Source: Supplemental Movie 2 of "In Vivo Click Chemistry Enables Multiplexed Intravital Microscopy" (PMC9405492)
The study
The authors test whether antibody staining can be cycled in living mice. Antibodies carry a dye on a linker designed to be cut by a tetrazine reagent (HK-Tz, "scissors"). Reagents are applied directly onto the exposed tissue.

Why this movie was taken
To follow one cycle over time in a live mouse. Blue: MC38 mouse tumour cells expressing the fluorescent protein BFP (the paper's MC38-BFP model is a dorsal skin window chamber in C57BL/6 mice). Green: anti-MHCII antibody with a non-cleavable label, applied before filming as a control. Red: cleavable anti-CD11b antibody, intended to mark tumour-associated macrophages (CD11b is a myeloid marker). Single merged panel. The printed clock, apparently min:s, runs from 00:00 to 37:12 over 25 frames, about 1.5 min apart (the caption says every minute). Printed labels give antibody addition at 7:45 and HK-Tz addition at 15:30. No scale bar is visible.

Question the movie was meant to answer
How do the blue, green and red signals, and the labelled cells, behave over the course of one cycle?

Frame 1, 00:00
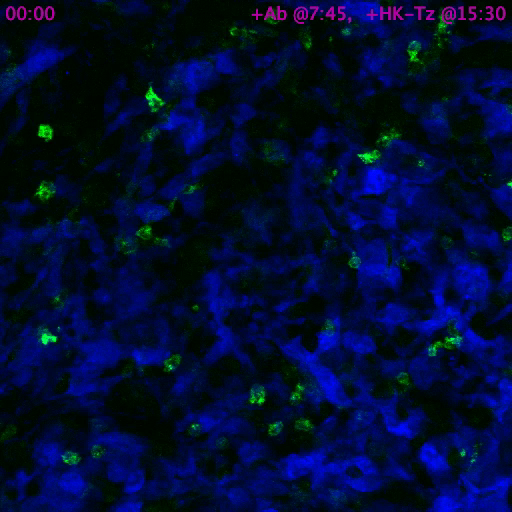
This is living MC38 colon tumour tissue in a mouse, in which cancer cells share space with host immune cells. The BFP-expressing tumour cells form an uneven meshwork of broad and elongated bodies. The unlabelled gaps between them probably hold stroma, vessels, other host cells, or tumour cells that are dim or out of focus.

Scattered among them, mostly singly or in small clusters, are MHCII-positive cells. MHCII displays peptides to CD4 T cells, so these are probably macrophages, dendritic cells or B cells; the marker alone cannot separate them. Some are compact with a stained rim, as expected for antibody on surface MHCII, while others are irregular or elongated, a shape that fits macrophages or dendritic cells. Bright patches within several could be clustered surface MHCII or antibody already taken up.

No CD11b signal is present, as expected before that antibody is added at 7:45, so this is the baseline. The experiment asks whether anti-CD11b can reach and bind myeloid cells in living tissue within minutes, and whether HK-Tz can then cut off its dye. The non-cleavable MHCII label and the BFP should show whether any loss is specific to cleavage, and whether cells stay in place. One frame cannot yet show movement.

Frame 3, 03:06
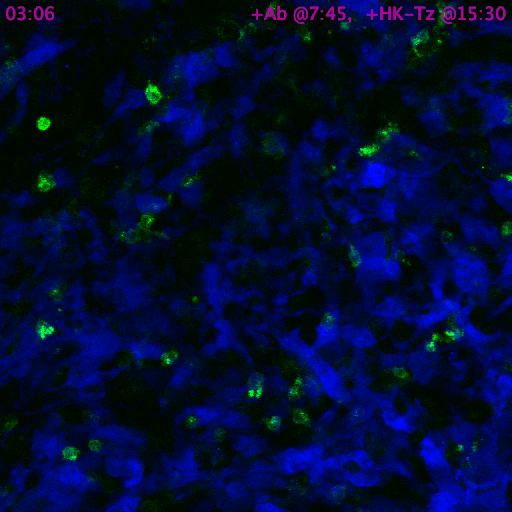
The MHCII-positive cells are alive and reshaping within minutes, and at least one is already moving. At the edge of a large tumour cell, one changes from a round, rimmed cell to an elongated one by 01:33 and stays stretched. Another largely withdraws its pointed extension and becomes rounder between 01:33 and 03:06. Near the top edge, a round cell draws its body away from a thin trailing strand by 01:33, and by 03:06 the body has shifted by more than half its own width past its tumour neighbours. Such changes fit actin-driven probing and crawling by macrophages or dendritic cells, although a slight focus change could contribute to some outlines.

In one cell among the lower clusters, MHCII label concentrates into two bright patches at one end by 01:33 and remains there. This could be capping of antibody-bound MHCII, movement into endocytic compartments, or cell turning; the movie cannot separate these.

The tumour cells largely keep their shapes and arrangement and shift together slightly, so their own displacement is tissue or stage drift. CD11b signal is still absent, and BFP and MHCII remain broadly steady, giving a stable pre-antibody baseline.

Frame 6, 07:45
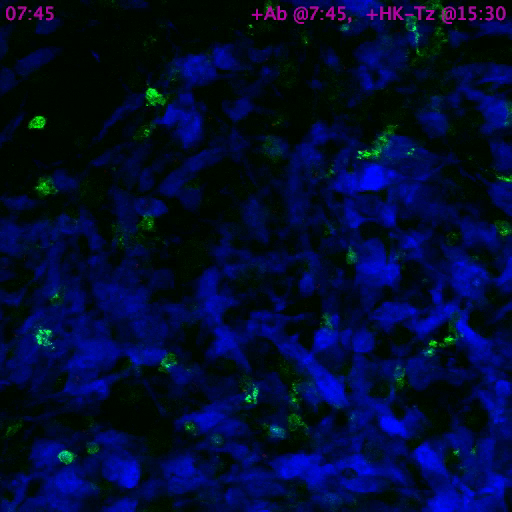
Some MHCII-positive cells crawl over short distances right up to antibody addition, so the myeloid staining test begins in tissue with active immune cells. Near the top edge, the cell that had begun to shift keeps advancing by nearly a body width, while a thin strand stays anchored near its starting place and stretches behind it, as expected for a crawling cell with a trailing tail. To the right of the long, spindle-shaped tumour cell, a rounded cell elongates by 04:39 and by 07:45 spans a narrow gap between tumour cells, which fits squeezing between neighbours. The isolated round cell in the tumour-poor area becomes more angular while staying near its place. In other work, dermal dendritic cells crawl through the skin interstitium (PMC2583051), but these cells' identity is unknown and their paths here are too short to show direction toward a target.

MHCII label stays patchy, and in a cell on the left it breaks into several smaller clumps by 06:12. Surface clustering or endocytosis of antibody-bound MHCII could explain this.

The tumour cells hold their arrangement. Their sharper edges and newly distinct bodies at 07:45 probably reflect a small change in focal plane, which also limits how far abrupt immune-cell changes can be read. CD11b labelling has not yet outlined any cell.

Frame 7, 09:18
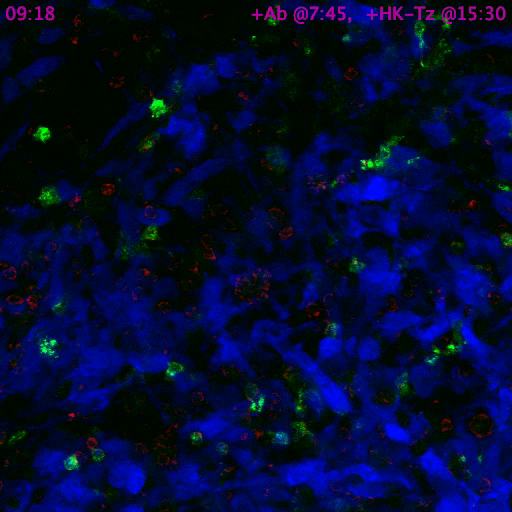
Anti-CD11b has reached and bound host myeloid cells within about a minute and a half of being added. Thin, broken rims now outline many cells that were invisible at 07:45, as expected for antibody binding an integrin at the plasma membrane before much uptake. Antibody probably diffuses through the spaces between cells in this shallow, exposed tissue. Some binding through Fc receptors remains possible.

Most of these cells lie in gaps between BFP-expressing tumour cells, so at least some of the dark spaces held myeloid cells. Many show little or no MHCII, and could be neutrophils, monocytes or MHCII-low macrophages. A few MHCII-positive cells, including the one against a large tumour cell and the tip of the elongated one, gain CD11b patches, which fits macrophages or CD11b-positive dendritic cells.

Binding is probably incomplete, since the rims are still faint. MHCII and BFP persist, and the whole tissue shifts together, so the new outlines reflect staining rather than an influx of cells.

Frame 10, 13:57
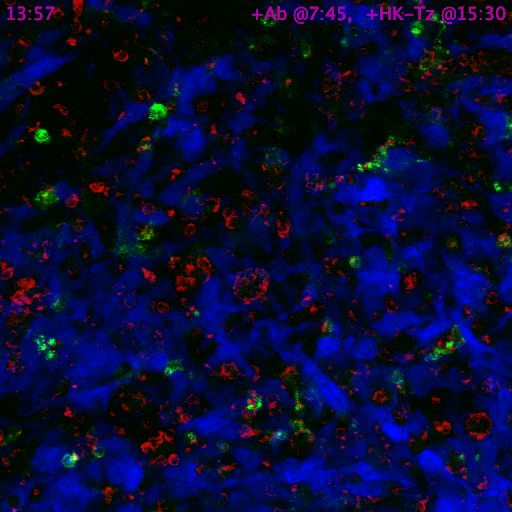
Anti-CD11b keeps binding, showing a much larger myeloid population than the first faint rims suggested. Most of the gain comes by 12:24, with a smaller rise by 13:57, as expected if antibody penetrates the tissue and fills available sites. Broken outlines become thicker and more continuous on cells already marked at 09:18, including the large round cell low on the right, so accumulating antibody explains much of the rise. Patches on other cells could be clustered integrin, folded membrane or early uptake.

Several MHCII-positive cells gain CD11b, including the one just below the bright compact cell on the left, which fits macrophages or CD11b-positive dendritic cells. That bright cell and the isolated one stay largely CD11b-negative beside stained neighbours, so poor antibody access is unlikely; they could be B cells or CD11b-low dendritic cells.

Antibody-coated cells can still move: one CD11b-positive cell elongates and creeps left by less than its own width while its neighbours hold position. BFP-expressing tumour cells keep their arrangement.

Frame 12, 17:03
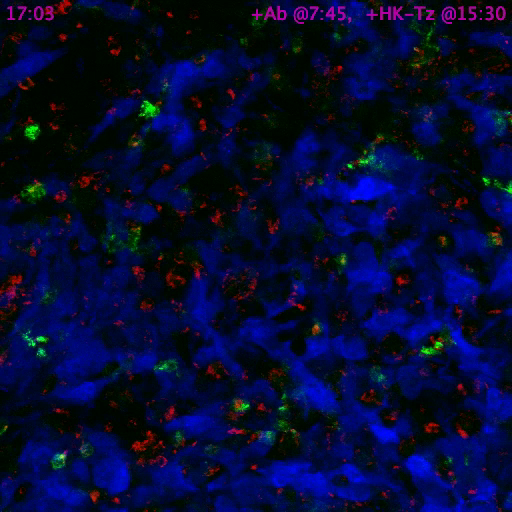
HK-Tz appears to be cutting dye from the anti-CD11b antibody on the myeloid cells within about a minute and a half. CD11b staining is still building, by roughly a fifth, from 13:57 to 15:30, so antibody was still accumulating when HK-Tz arrived; by 17:03 nearly every stained cell has dimmed and the typical cell keeps a little under 60% of its label. The large round cell low on the right loses most of its rim, keeping a patch at its lower edge, yet its dark round body remains, so it has lost label rather than left. Over the same step the MHCII label falls by only a few per cent, which favours cleavage over general dimming. BFP dims by about a tenth as the tissue shifts, so a focus change probably exaggerates some CD11b losses.

Loss is incomplete. The remaining patches could be antibody awaiting cleavage, or label already taken up where HK-Tz acts more slowly.

MHCII-positive cells still remodel: the bright compact cell turns angular by 15:30 and stays irregular, which slightly favours a dendritic cell or macrophage over a resting B cell. To the right of the spindle-shaped tumour cell, the cell that had squeezed into a gap is round again by 15:30, about one cell width from where it began, so it has probably crawled through. BFP-expressing tumour cells keep their arrangement, without obvious acute damage.

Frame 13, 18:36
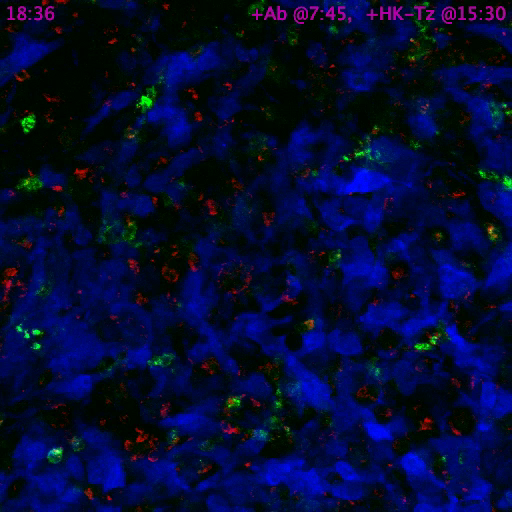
HK-Tz probably keeps removing dye from the CD11b-positive myeloid cells at an almost unchanged pace: nearly every stained cell dims again, losing about a third of the label it had left, so the typical cell now keeps roughly 40% of its 15:30 level. The large round cell low on the right loses almost half of the patch left on its lower edge, while its dark body stays between the same tumour neighbours. The compact CD11b-positive cell in a dark gap right of centre also dims from a bright clump to a fainter, diffuse patch, and the clustered cells low on the left lose about 30%.

The MHCII-positive cell beside the dark gap below centre is an exception, keeping most of its CD11b label. Slower reagent access or antibody taken up into endosomes could explain this, but the images cannot tell which.

MHCII label falls much less, again favouring cleavage over general dimming. Its cells still reshape: the bright compact cell extends upward, and the one below it on the left flattens. A CD11b-positive cell at right also appears flattened, though partial label loss could mimic this. BFP-expressing tumour cells shift slightly with the whole tissue and keep their arrangement.

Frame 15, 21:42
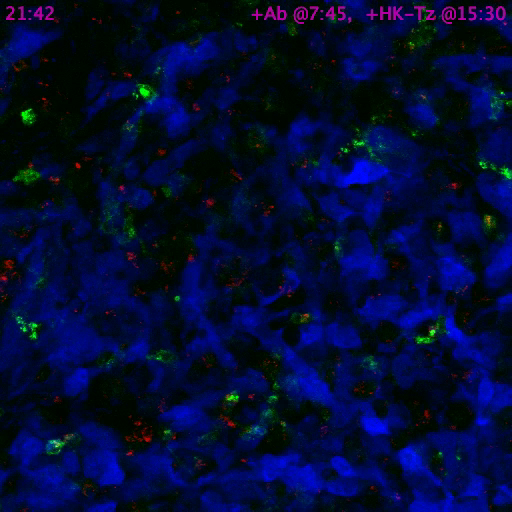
HK-Tz continues to strip dye from anti-CD11b on the myeloid cells, at a steady proportional rate: each minute and a half still removes about a third of what is left, as expected when excess reagent cuts a dwindling pool of linkers. The typical cell keeps only about 15% of its 15:30 label by 21:42. The large round cell near the centre loses much of its speckled rim, while a smaller round cell to its right fades from a clump to faint specks, its dark body still between the same tumour cells. The imaged plane drifts gradually and may add to some losses, but retained bodies and MHCII label still near 80% of its 15:30 level favour cleavage.

Remaining CD11b label is increasingly punctate. In the two small MHCII-positive cells on the right, it sits within the MHCII-stained area, which fits endocytosed antibody poorly reached by HK-Tz; clustered surface antibody would look similar.

MHCII-positive cells keep remodelling: one right of centre narrows against a tumour cell, and the rounded one low on the left stretches toward its neighbour. BFP-expressing tumour cells hold their arrangement despite slight tissue drift.

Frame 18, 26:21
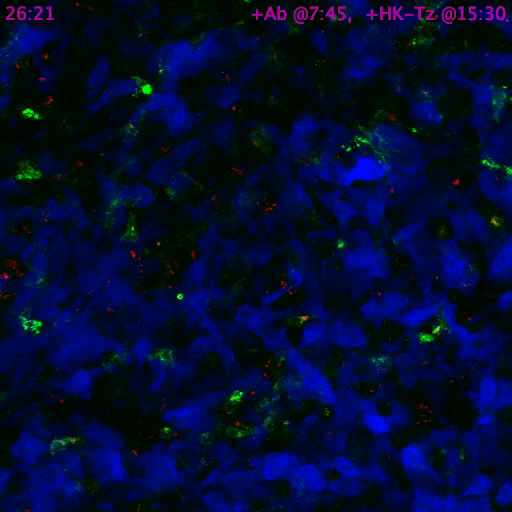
HK-Tz cleavage is probably now reaching the slower cells, while a small fraction of anti-CD11b label resists it. The myeloid cluster low on the left keeps a bright clump through 23:15, then fades to sparse specks by 26:21. The large round cell near the centre also loses most of its remaining rim. Continued MHCII label argues against general dimming, although cell movement or a focus change could hide some label.

Retention differs between cells. The MHCII-positive cell beside the dark gap below centre keeps a CD11b patch at one end throughout. A nearly MHCII-negative spot at far right also persists as a compact patch, so retention is not limited to MHCII-positive cells. Endocytosed antibody or tightly clustered surface label could explain both.

MHCII-positive cells remain active: one against a tumour cell contracts from a spindle to a compact spot, and the isolated cell at upper left flattens. BFP-expressing tumour cells largely hold their arrangement about eleven minutes after HK-Tz addition, without obvious acute damage.

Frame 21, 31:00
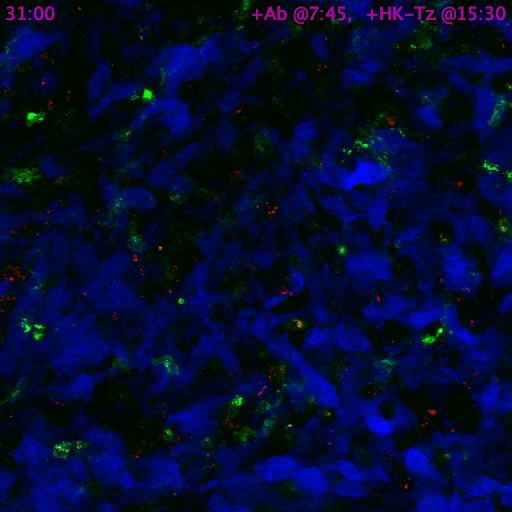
HK-Tz cleavage has probably reached a plateau: the myeloid cells show no clear net loss of CD11b label over these four and a half minutes, and what remains is mostly small puncta rather than outlines. Many puncta and MHCII-positive cells dim together at 29:27 and recover by 31:00, so that dip is more likely a focus change than cleavage.

The MHCII-positive cell beside the dark gap still holds its CD11b patch. In the tumour-poor area low on the right, scattered CD11b specks give way to a denser clump by 31:00. Endosomes gathering or surface antibody clustering would fit, but refocusing could also do this. Endocytosed antibody protected from HK-Tz remains a plausible source of the residue, though unproven.

MHCII-positive cells still reshape: one left of the spindle-shaped tumour cell becomes arched by 29:27 and stays so, and label in another on the left separates into two clumps. Tumour cells drift together slightly but keep their arrangement.

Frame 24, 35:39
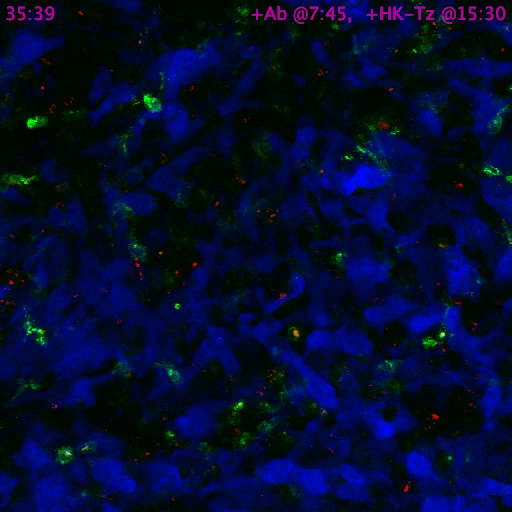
The myeloid cells stay at the cleavage plateau about 20 minutes after HK-Tz. Residual CD11b label remains as puncta, and outlines do not return, so little intact labelled antibody seems to be rebinding. The clump in the tumour-poor area low on the right persists in each frame, making it a stable deposit rather than passing focus flicker.

The MHCII-positive cell beside the dark gap rounds up by 35:39, and its CD11b patch now lies inside a faint MHCII rim. That fits endocytosed antibody shielded from HK-Tz slightly better than a surface cap, although a cap seen face-on would look similar.

MHCII-positive cells keep remodelling in place, probably through actin. The broad, speckled cell at far left flattens by 34:06 and stays elongated. The compact cell against the upper-left tumour cell enlarges and rounds by 35:39, while the small round one right of centre becomes irregular. BFP-expressing tumour cells hold their arrangement, with no obvious acute toxicity from the cycle.

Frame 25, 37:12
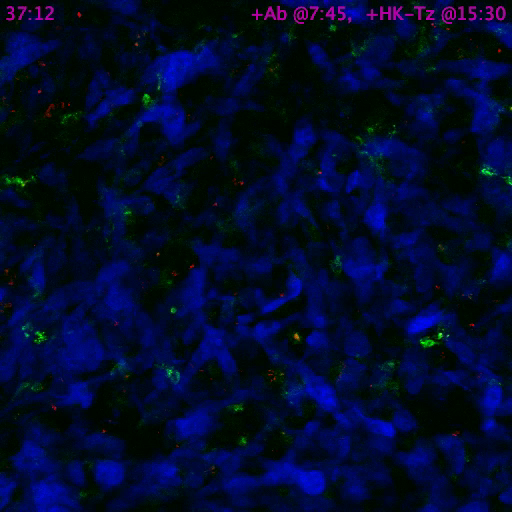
The tissue has probably shifted in depth, so this last interval says little new about HK-Tz cleavage. BFP-expressing tumour cells change along with the immune cells: the bright one at upper right is replaced by smaller profiles, and the dark-centred one low on the right by an elongated body. The isolated MHCII-positive cell at upper left and the rounded one low on the left disappear in the same step, more likely leaving the imaged plane than migrating or losing a non-cleavable label. Loss of the CD11b clump in the tumour-poor area therefore cannot be credited to cleavage. Some abrupt reshaping described earlier may likewise have been depth change.

The MHCII-positive cell beside the dark gap keeps its CD11b patch, and other puncta remain, so cleavage ends incomplete; endocytosed antibody is still a plausible, unproven reason. CD11b outlines have not returned nearly 22 minutes after HK-Tz, while MHCII label survives on many cells, supporting selective dye removal.

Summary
In this living MC38 tumour, host immune cells sit among BFP-expressing tumour cells. From 00:00 to 07:45, MHCII-positive cells, probably macrophages, dendritic cells or B cells, reshape, and a few crawl locally while the tumour cells hold their arrangement. Anti-CD11b added at 07:45 binds quickly: thin rims appear at 09:18 on myeloid cells that were already in the tissue but unlabelled, and staining keeps building, more slowly, until 15:30. Antibody probably diffuses between cells in the exposed tissue.

After HK-Tz at 15:30, the reagent probably cuts off the dye: CD11b label falls by roughly 35–40% per frame interval of about a minute and a half until 21:42, then more slowly to a plateau around 26:21. Scattered puncta remain through 35:39, perhaps endocytosed or clustered antibody that the reagent reaches poorly. Several dark cell bodies stay in place as their rims fade, so those cells lost label rather than left. MHCII-positive cells keep reshaping, and some move by about one cell width, without clear long-range migration. A depth shift at 37:12 replaces part of the imaged cell layer.

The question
The movie answers this partly. CD11b label is absent through the baseline, reaches about a fifth of its maximum at 09:18, peaks at 15:30, and in the typical cell falls to just under 60% by 17:03, 15% by 21:42 and 7% by 26:21. Over those eleven minutes MHCII label falls by about a quarter and BFP by about a sixth, which supports selective cleavage. Labelled cells reshape and a few crawl, and tumour cells show no obvious acute damage.

Cleavage is incomplete, and MHCII label weakens after 15:30, so it is an imperfect reference. Gradual plane drift after 15:30, and depth changes at 29:27 and 37:12, limit cell tracking. Without a mock HK-Tz addition or a non-cleavable anti-CD11b, washing, uptake and bleaching cannot be fully excluded. Restaining and longer-term health are not tested.

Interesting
1. Many CD11b-positive cells show little or no MHCII; at 13:57 only about one CD11b-stained object in five overlaps clear MHCII label. In other work CD11b is carried by monocytes, neutrophils, macrophages and dendritic cells (PMC3579793), so it may mark more than tumour-associated macrophages here. I am confident in the pattern but not the identities. Adding Ly6G, Ly6C and F4/80 antibodies, with Fc block and isotype controls, would test this.

2. Residual CD11b puncta differ between cells. The MHCII-positive cell beside the dark gap keeps most of its patch at 18:36 and still shows it at 37:12, while the large round cell low on the right loses more than three quarters of its label by 18:36. Faster endocytosis in some cells could protect antibody; confidence is moderate. A pH-sensitive dye, an endosomal marker or varied delays before HK-Tz could test this.

3. MHCII label becomes clumped in the cell at left by 06:12, and one cell near the top edge crawls with a trailing strand, both starting before anti-CD11b or HK-Tz is added. Those reagents therefore cannot have started either change. Crosslinking by the earlier anti-MHCII antibody could drive capping or uptake, while crawling may be normal surveillance or a response to surgery or imaging. Confidence in these causes is low because focus changes. Fab fragments, an independent membrane reporter and z-stacks without added reagents would separate these.

